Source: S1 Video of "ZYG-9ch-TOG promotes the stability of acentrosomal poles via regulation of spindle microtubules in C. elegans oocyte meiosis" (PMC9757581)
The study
C. elegans oocytes build meiotic spindles without centrosomes. The authors tag ZYG-9, a protein of a family known to act on microtubules, at its own gene with a degron and GFP, so that it can be filmed and, when auxin is added, degraded. They use this to ask what ZYG-9 does in oocyte spindles.

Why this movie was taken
It is part of the validation of the tagged strain. A control oocyte is filmed in utero, inside the worm, with no depletion described. Left panel: merge of mCherry::tubulin (magenta, microtubules) and degron::GFP::ZYG-9 (green). Right panel: GFP::ZYG-9 alone, in grey. The printed clock (min:sec) runs from 00:00 to 26:00 over 53 frames, so about 30 s per frame. Scale bar 10 µm. Images in the study are generally maximum projections of z-stacks 1 µm apart; the exact settings for this movie are not given.

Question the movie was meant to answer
Where is tagged ZYG-9 in the oocyte during meiosis, and does its distribution relative to the microtubules change over time?

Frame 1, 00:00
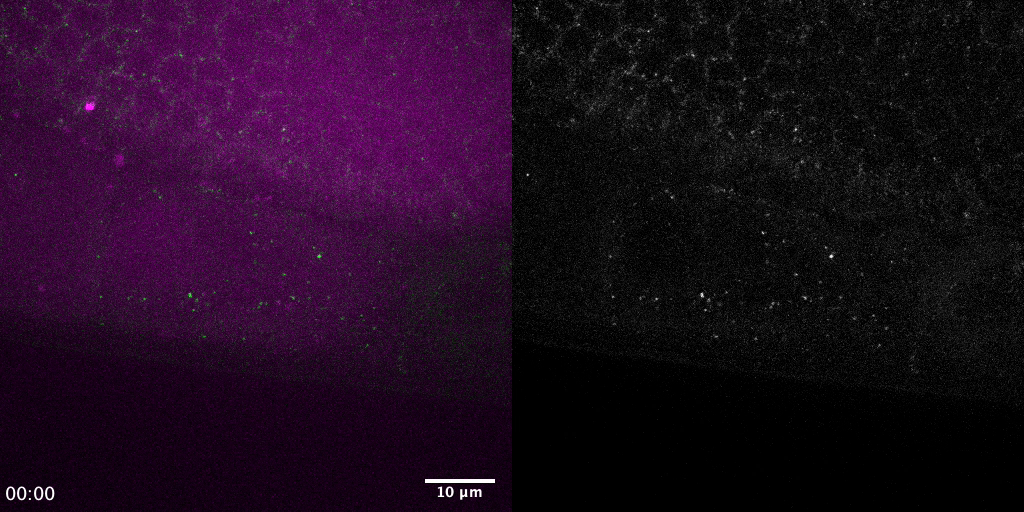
The C. elegans oocyte must build a meiotic spindle without centrosomes. In other work, after maturation signals break down its nuclear envelope, microtubules form around the chromosomes, gather into several poles and settle into a bipolar spindle. The cell is ovulated through the spermatheca and fertilised, then divides twice at its cortex, discarding a polar body each time. ch-TOG proteins bind tubulin dimers and generally promote microtubule growth at plus ends, and in many cells they also help organise poles. Tagged ZYG-9 beside mCherry::tubulin should show whether the protein joins this spindle, and at which stage and part. No depletion is described here, so this is the reference behaviour.

One oocyte in the dimmer lower row is probably already starting nuclear envelope breakdown. It has a rounded zone about 10 µm across, the size of an oocyte nucleus, where tubulin is roughly 15% brighter than around it and ZYG-9::GFP roughly 30% dimmer. An intact nucleus keeps tubulin out; in other work, soluble tubulin concentrates in the nuclear volume once the envelope becomes leaky (PMC11222656). So tubulin has probably entered while ZYG-9 is still excluded. No microtubule bundles are visible. The upper tissue is probably syncytial germline, its ZYG-9 meshing the cytoplasm around closely packed nuclei about 5 µm across. The scattered puncta could be autofluorescent granules, and the compact tubulin-bright spot on the tissue border is too small for a typical spindle.

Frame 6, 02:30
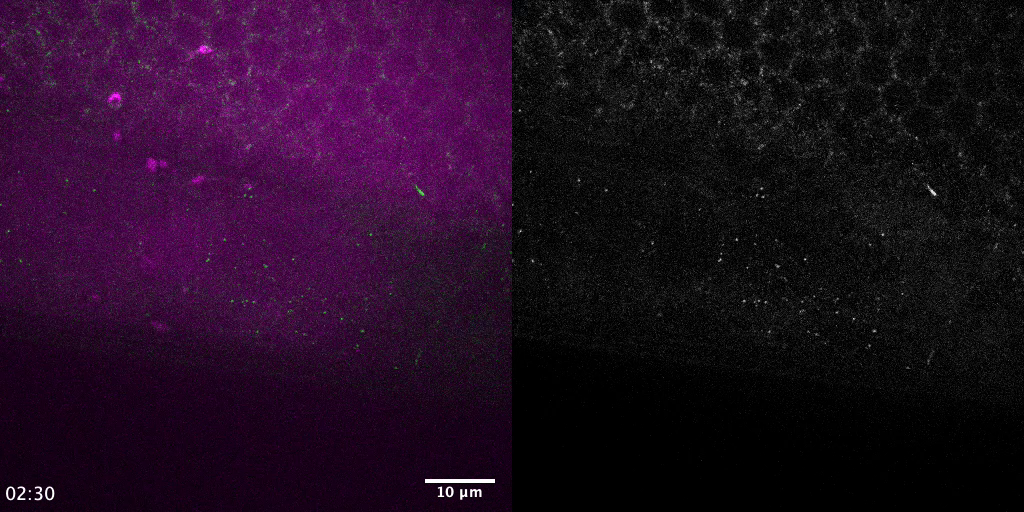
The oocyte nucleus stays in its half-open state: tubulin remains about 15% enriched in the rounded nuclear zone, and ZYG-9::GFP remains about 30% below its surroundings there until 02:00. By 02:30 the ZYG-9 deficit has shrunk to about 20% and a small brighter tubulin patch appears at the zone's edge, so ZYG-9 may be starting to enter as the first microtubules form. ZYG-9 may lag tubulin because it is a larger protein, but that is a guess, and slow focal drift could also blur the dark zone. The zone shifts about 4 µm along the row, and the germline drifts the same way, so the tissue is moving.

No spindle has formed. The germline mesh becomes clearer and spreads across the upper tissue, with ZYG-9 in the cytoplasm around regular, closely packed nuclei; such a fast change is more likely drift in depth than germline remodelling.

The tubulin-channel bodies along the tissue border change shape and number, and one becomes ring-like. They lack matching ZYG-9, so they could be vesicles holding mCherry, which survives in lysosomes, perhaps in sheath cells. A short ZYG-9-channel rod at the border, present from 01:30, has no tubulin partner; it may be an autofluorescent granule. The scattered puncta keep rearranging, as mobile granules would.

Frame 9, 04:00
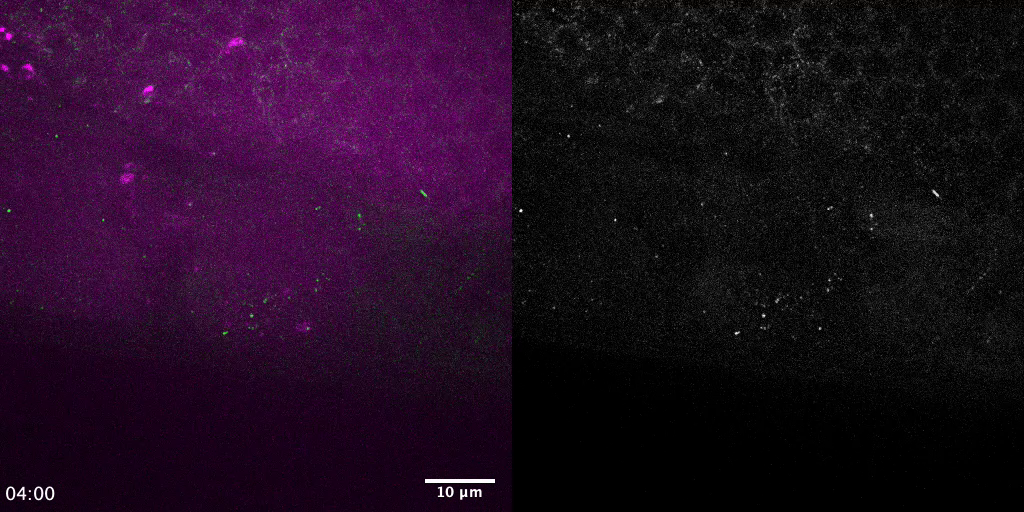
The oocyte probably completes nuclear envelope breakdown for ZYG-9 and starts polymerising microtubules. The ZYG-9::GFP deficit in the nuclear zone shrinks to about 10% at 03:00 and is gone by 03:30. Over the same minute the smooth tubulin haze becomes streaky: a curved streak lies along one rim at 03:00, and at 03:30 a bright bar about 5 µm long sits there, with the haze above it. In other work, tubulin entry is followed by bundles beneath the disassembling lamina, forming a cage around the chromosomes (PMC9851561). ZYG-9 is not enriched on the bar; a separate study likewise did not detect GFP::ZYG-9 on the cage (PMC7328010). A depth change could also fill in the dark zone, but the microtubule streaks appearing within it make breakdown more likely.

At 04:00 most of this structure leaves view, with only a smudge left, while a dark gap opens between two rounded tubulin-filled masses in the oocyte row. The cells are therefore moving or changing shape, and the spindle material has probably left the imaged depth rather than dissolved.

The germline mesh becomes less even, as expected from the same shift. The border bodies keep changing shape, and one has a faint ZYG-9-channel patch at its flank, either GFP or autofluorescence. The rod disappears and reappears at nearly the same spot, which fits a granule moving in and out of focus.

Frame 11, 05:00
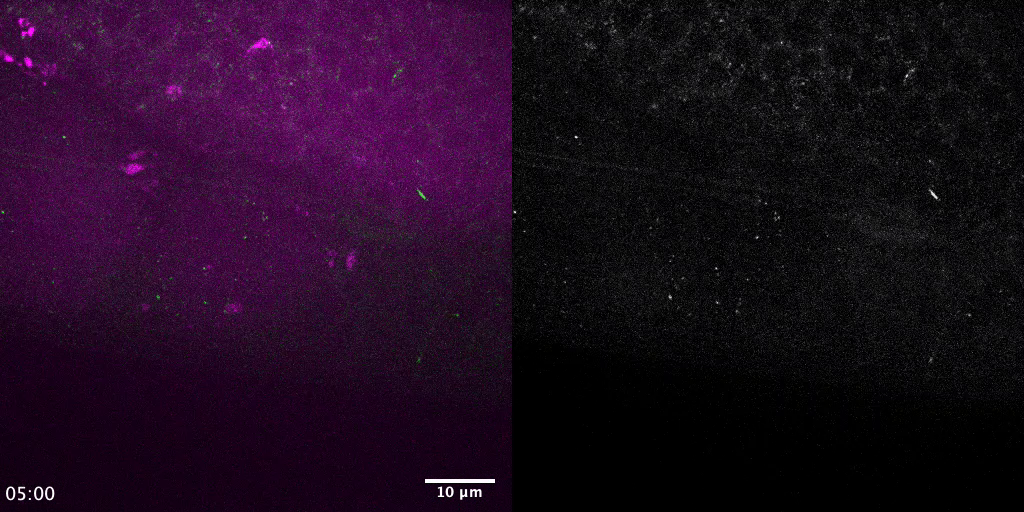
The oocyte shows no microtubule assembly in view now, probably because the nuclear zone has moved out of the imaged depth. The dark gap in the oocyte row persists at 04:30 and 05:00, separating two rounded, tubulin-filled masses, and the front of the row draws back by about 1.5 µm. In other work, the oocyte next to the spermatheca rounds up as its envelope breaks down, while sheath cells contract around it (PMC5148669). Rounding or a sheath squeeze could open this gap, but the sheath is unlabelled. ZYG-9::GFP still outlines the compartments of the probable germline, with no microtubule array to join; its local brightening there has no clear tubulin partner.

Tissue layers move differently. From 04:30 to 05:00, several tubulin-channel bodies near the germline shift together by about 3 µm, while the ZYG-9-channel rod barely moves. The rod therefore probably lies in another layer, perhaps the body wall or outside the worm. Faint parallel lines also appear along the tissue border in the ZYG-9 channel at 05:00; they could be cuticle ridges or muscle coming into focus, and match no tubulin fibres.

Two new tubulin-channel bodies in the dimmer tissue lack obvious ZYG-9, so they look more like vesicles than spindles.

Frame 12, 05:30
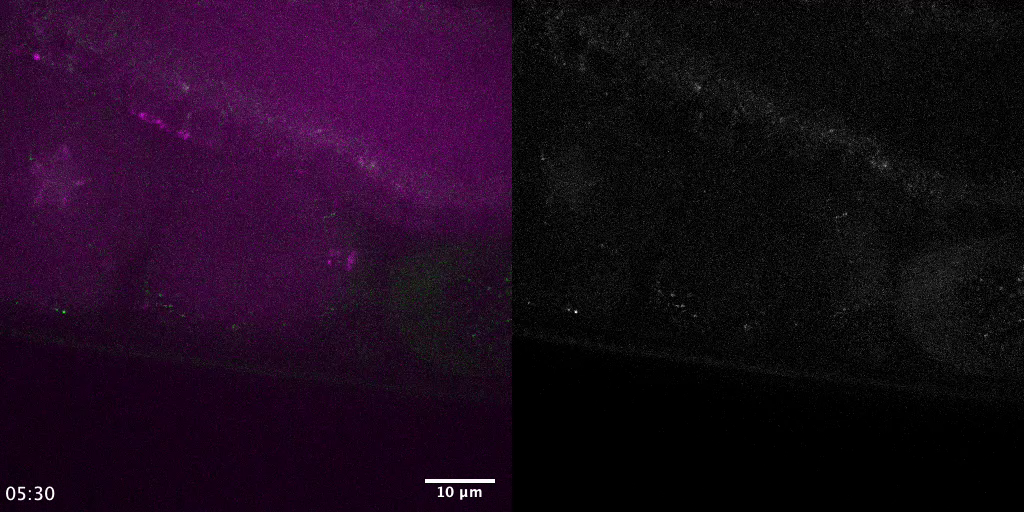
The oocyte has a star-shaped set of early microtubules, and ZYG-9 has now joined the same region. Tubulin is enriched over about 8 µm, with five or so points, and the ZYG-9::GFP haze there is nearly twice as bright as the nearby cytoplasm. This reverses the earlier nuclear zone, where ZYG-9 was excluded. The haze fills the star rather than tracing its points, as in other work, where GFP::ZYG-9 first lies diffusely near the chromosomes (PMC7328010). The points are probably early bundles, although a collapsing envelope could shape them.

The star lies in the mass farther from the dim rounded structure, about 20 µm from where the early bundle was at 03:30. It is probably the same nucleus, carried back as the row moved, but it was out of view between, so a neighbour's nucleus cannot be excluded, and its formation was not seen.

Nearly every structure changed within 30 s, so the worm or focus must have shifted. The upper tissue has lost its honeycomb for a smooth tubulin-rich interior with granular ZYG-9 along its rim, as expected if the view moved from the germline surface towards its core. Tubulin-channel bodies now line this border, consistent with vesicles in sheath cells. The faintly GFP-bright rounded structure at the front of the row remains unidentified.

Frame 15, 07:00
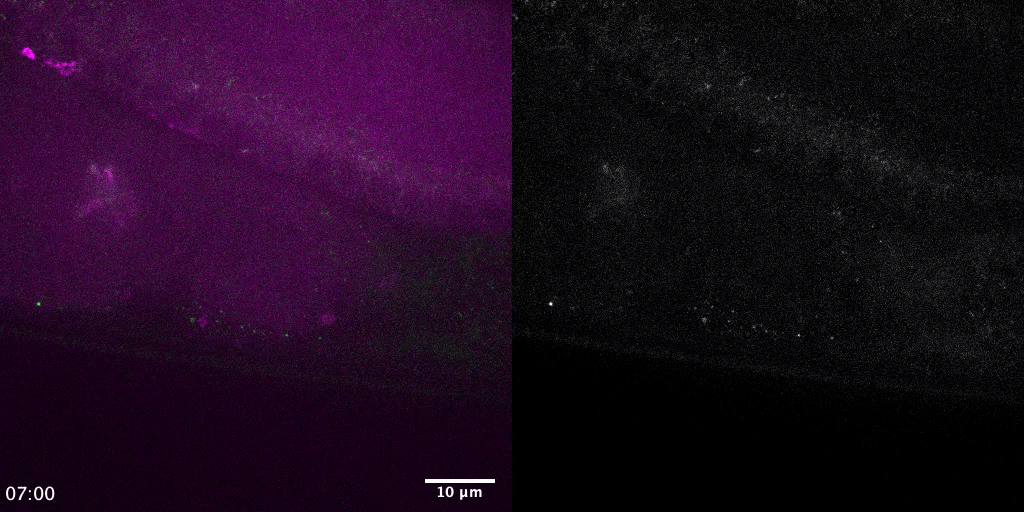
The oocyte is now probably building microtubule bundles. By 06:00 the hazy star has sharpened into several straight, tubulin-rich arms, and by 07:00 they are rearranged, with two brighter prongs at one end and a thicker arm opposite. Distinct bars are easier to explain as bundles gathering towards provisional poles than as a collapsing envelope alone, so this strengthens the early-assembly reading. Rotation of the structure could contribute to the rearrangement.

ZYG-9::GFP starts as a broad haze over the whole region rather than tracing each arm. By 07:00 it is stronger and concentrated near the two prongs, suggesting that it is beginning to join the microtubules there, though the signal is weak.

The structure also travels about 7 µm, mostly after 06:00, with the boundary to the neighbouring oocyte moving the same way. The adjoining germline border and the granules near the body wall do not follow, so the oocyte row is probably sliding inside the gonad, plausibly through sheath contraction. Ovulation itself is not visible.

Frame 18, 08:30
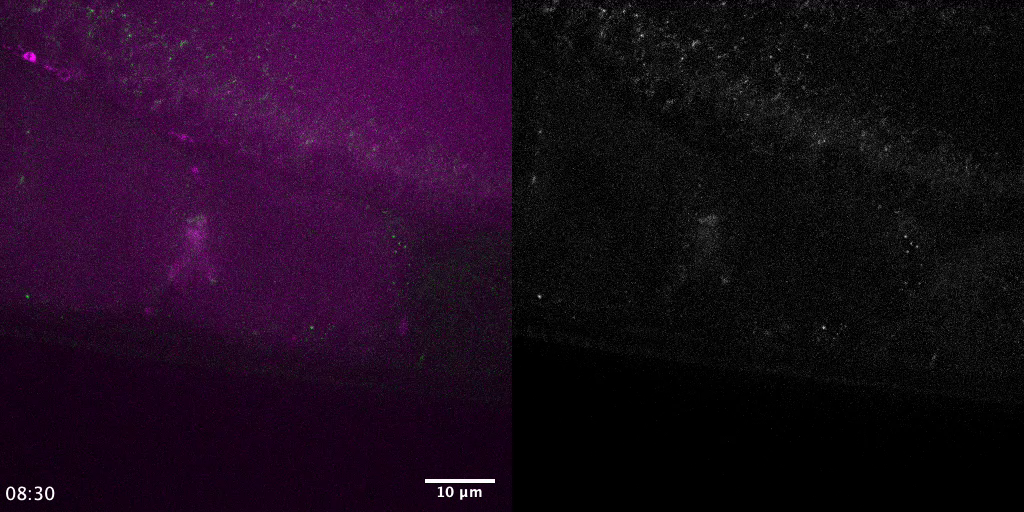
The oocyte is focusing its microtubules into a few provisional poles. Both prongs converge into one bright tip by 08:00, with a hazy fan behind it. By 08:30 the structure is an inverted Y about 10 µm long, with a dense knot and two splayed legs. Three arms fit the multipolar stage known from other acentrosomal oocyte work, although rotation could exaggerate the reshaping. ZYG-9::GFP now sits most strongly at the knot's outer end, slightly beyond the tubulin peak, and more weakly at a leg tip. Both spots are dim but stand well above the cytoplasmic background, so ZYG-9 is probably already enriched at forming poles while the spindle is multipolar.

The two rounded masses in the oocyte row come together: the dark gap between them closes by 07:30 as the blunt front pushes about 4–10 µm, depending on where along it, toward the dim rounded structure, then only creeps. The spindle travels about 15 µm, slowing too. The cells were therefore probably pushed by sheath contractions, while their contents also flowed or turned. From 08:00 a faint row of ZYG-9-channel puncta runs above the spindle; it could be a boundary between oocytes, so the spindle may lie near the edge of its cell. The rounded structure could be the spermatheca, making this possible early ovulation, but no entry is visible.

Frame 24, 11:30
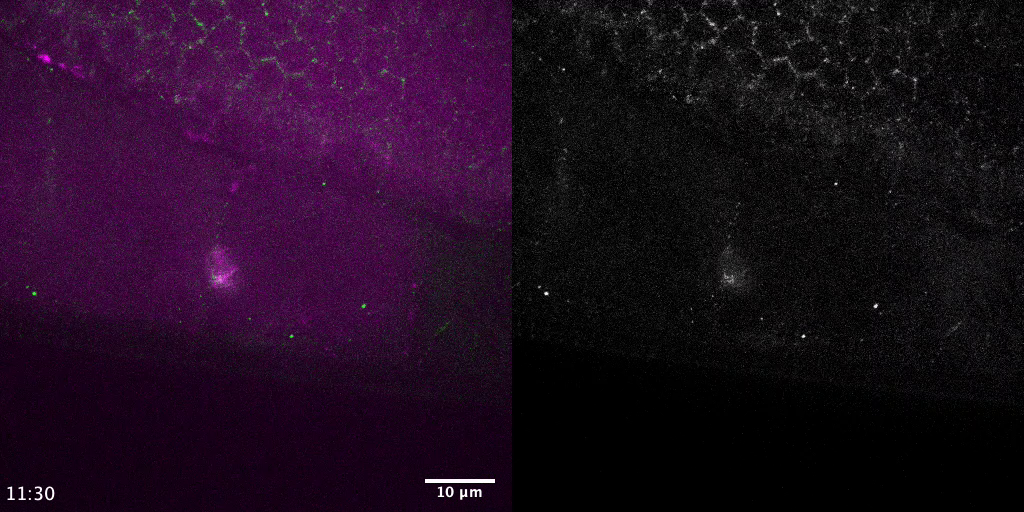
The oocyte is probably coalescing its provisional poles as its microtubules draw together. At 09:00 two legs still splay from the knot, and ZYG-9::GFP marks the knot's outer end and, more weakly, the leg tips, supporting early enrichment at poles. By 09:30 one leg fades while the other brightens, leaving mainly two tubulin-rich ends by 10:00. The structure then shortens from about 10 to 7 µm. ZYG-9 fades at the former knot and by 11:00–11:30 is strongest at the opposite end, overlapping the densest tubulin, with a haze over the rest. Merging poles would bring tubulin and ZYG-9 together like this, but tilting could also shorten the structure and hide one end. A bipolar spindle is not yet clear.

The spindle shifts about 5 µm, partly along with the puncta at the neighbouring oocyte's boundary, so the row is still sliding slowly. The oocyte's front advances little, and ovulation is not visible. The returning germline honeycomb indicates another small change in depth, which could also affect apparent ZYG-9 brightness.

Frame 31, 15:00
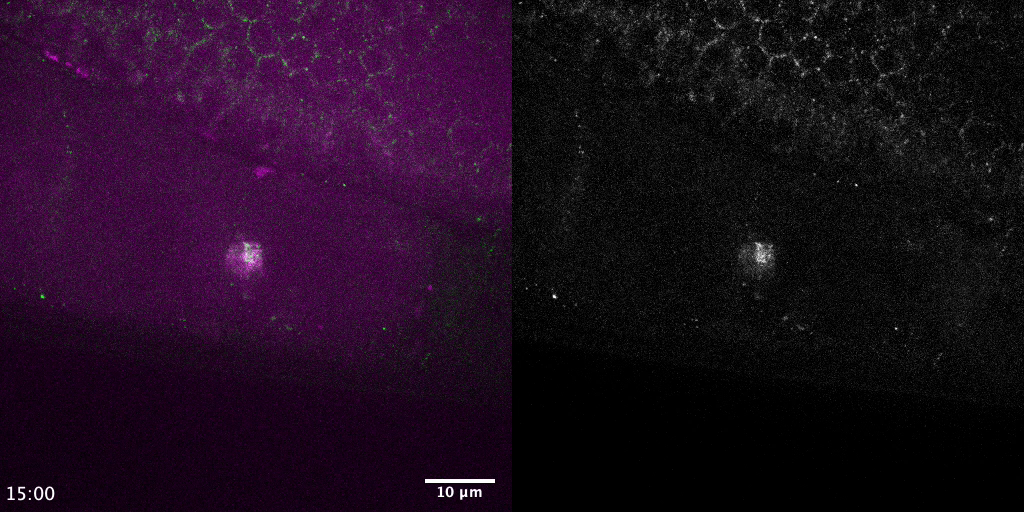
The oocyte is packing its spindle into a compact body about 5–6 µm across, and ZYG-9 now overlaps it more strongly. At 12:00 a tubulin-rich knot still carries a fainter projection. At 12:30 ZYG-9::GFP brightens sharply over the knot. By 14:00 the brightest tubulin and ZYG-9 lie on the opposite side, above a hazy tail, and by 15:00 ZYG-9 fills a patch of about 3–4 µm within a rounder tubulin halo.

The protein is probably accumulating on densely packed microtubules, perhaps at coalescing poles. Its brightness dips between 12:30 and 15:00, though, so depth changes account for part of the variation. The reversal of the bright side suggests that the spindle turned or tilted rather than that ZYG-9 moved between poles. A spindle seen nearly end-on would also look round and compact, so neither completed pole merging nor bipolarity can be claimed.

The spindle moves about 4 µm, and the neighbouring oocyte's boundary shifts the same way by roughly 2–3 µm, so the row is still creeping forward. Ovulation is not visible.

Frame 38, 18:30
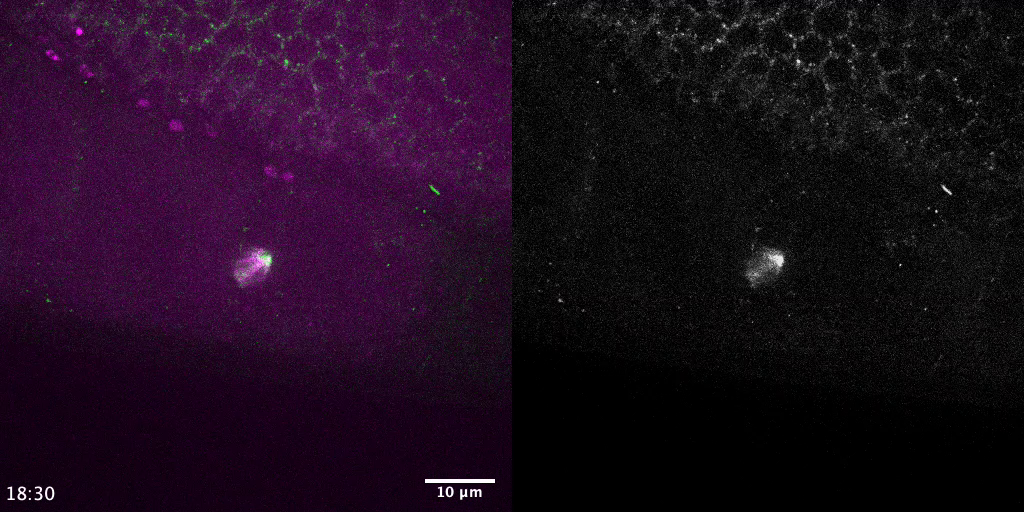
The oocyte now seems to be resolving its compact spindle into a bipolar one, with ZYG-9 enriched at the poles. At 15:30–16:00 the spindle is still round, and ZYG-9::GFP is dimmer and spread over it. By 17:00 ZYG-9 gathers strongly at one side, and by 17:30 it forms a dense cap about 2 µm across. A weaker patch is visible at the opposite end by 18:00, and by 18:30 the spindle is an oval roughly 7 µm long, with more tubulin relative to ZYG-9 between the ends.

Two opposed ends on one axis suggest that the provisional poles have coalesced into two. An end-on spindle tilting into view could also produce this shape, and tilt or depth could explain the unequal caps. The germline honeycomb stays visible without matching brightening, so a general focus change is unlikely to account for the ZYG-9 rise.

The spindle shifts only about 2 µm and the oocyte's front is nearly still, so the row has largely stopped sliding; ovulation is not visible.

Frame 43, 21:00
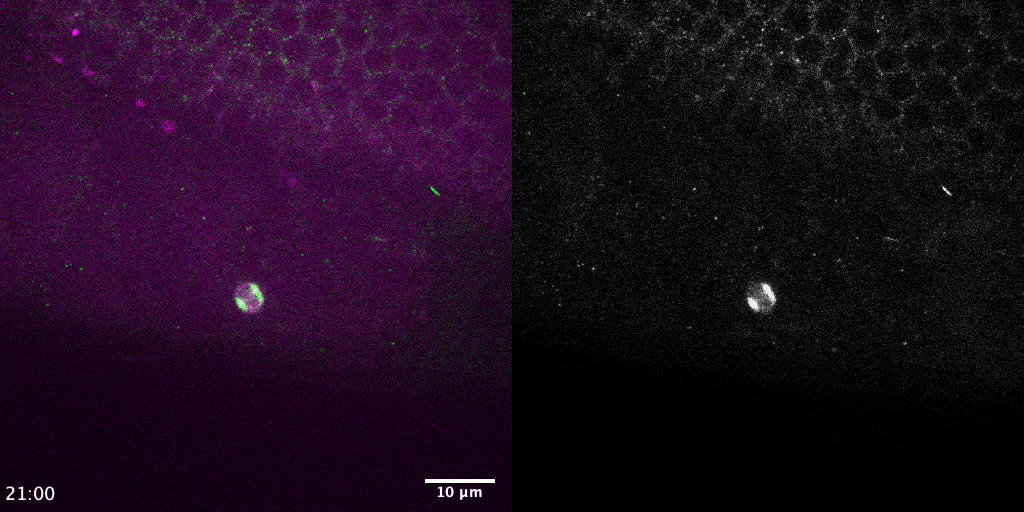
The oocyte now has a clearly bipolar spindle, with ZYG-9 concentrated at both poles, which strengthens the earlier reading. The weaker pole catches up first: by 19:00 ZYG-9::GFP marks both ends, and by 20:30–21:00 the patches have widened into two facing bars of similar brightness. Tubulin fills the rounder body between them, where ZYG-9 is about half as bright as in the bars. The germline signal does not brighten in parallel, so this is probably real enrichment.

The spindle also shortens from about 7 to 5 µm, and its total tubulin signal falls by roughly a third between 20:00 and 21:00 while ZYG-9 falls only about 15%. The soluble tubulin around it changes little, so microtubules are probably being lost while ZYG-9 stays at the poles, although depth could contribute. In other work, *C. elegans* meiotic spindles shorten and their poles broaden at the start of anaphase (PMC9851561), which this resembles; tilt could also shorten it. Its axis stays oblique, and without a chromosome marker anaphase cannot be called.

The spindle travels about 4 µm toward the oocyte's outer margin while the neighbouring boundary barely moves. Unlike the earlier sliding of the whole row, this is movement within the cell, probably transport toward the cortex, although the cortex itself is not resolved.

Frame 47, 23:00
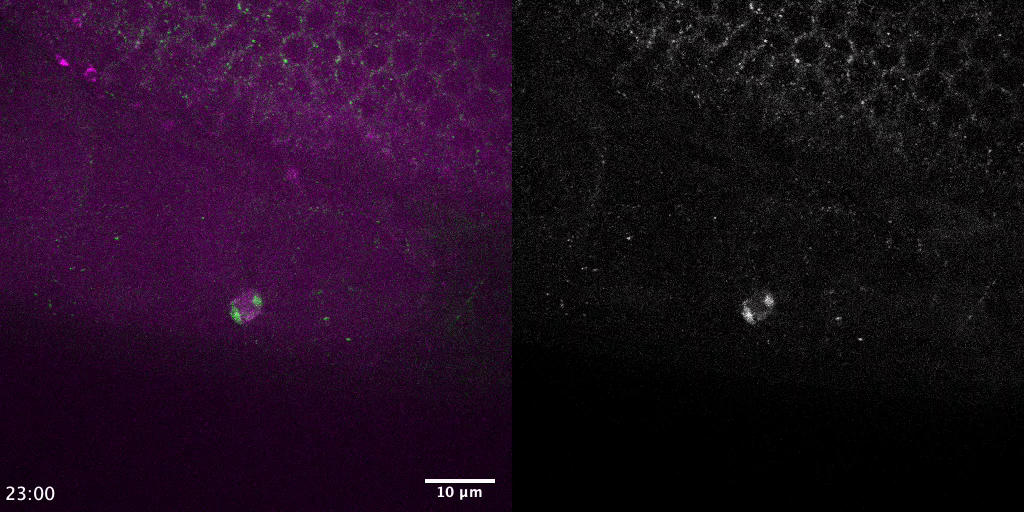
The oocyte keeps its bipolar spindle, but the spindle weakens in both channels and begins to lengthen between its ZYG-9 patches. The broad polar bars of 21:00 shrink by 21:30, mostly at the inner pole, and by 23:00 they are two smaller, dimmer patches. From 21:00 to 23:00 the spindle's tubulin and ZYG-9 signals each fall by about 40%, so this is not a selective loss of ZYG-9. ZYG-9 falls fastest in the middle, to about a fifth of the polar level, so its polar preference sharpens as the amount drops. Microtubules may be depolymerising and releasing ZYG-9 with them. The border rod fades out over the same period, so a depth change could contribute, despite the germline signal holding up.

The ZYG-9 patches move apart from just under 3 to about 3.5 µm, widening at almost every 30 s step, so the earlier shortening has ended. In other work, spindles elongate in anaphase after shortening; the steadiness makes chance tilting less likely, but patch shrinkage could add to it and chromosomes are unlabelled. The spindle creeps about 1.5 µm further toward the outer margin, consistent with approach to the cortex; its axis remains oblique without a sustained turn.

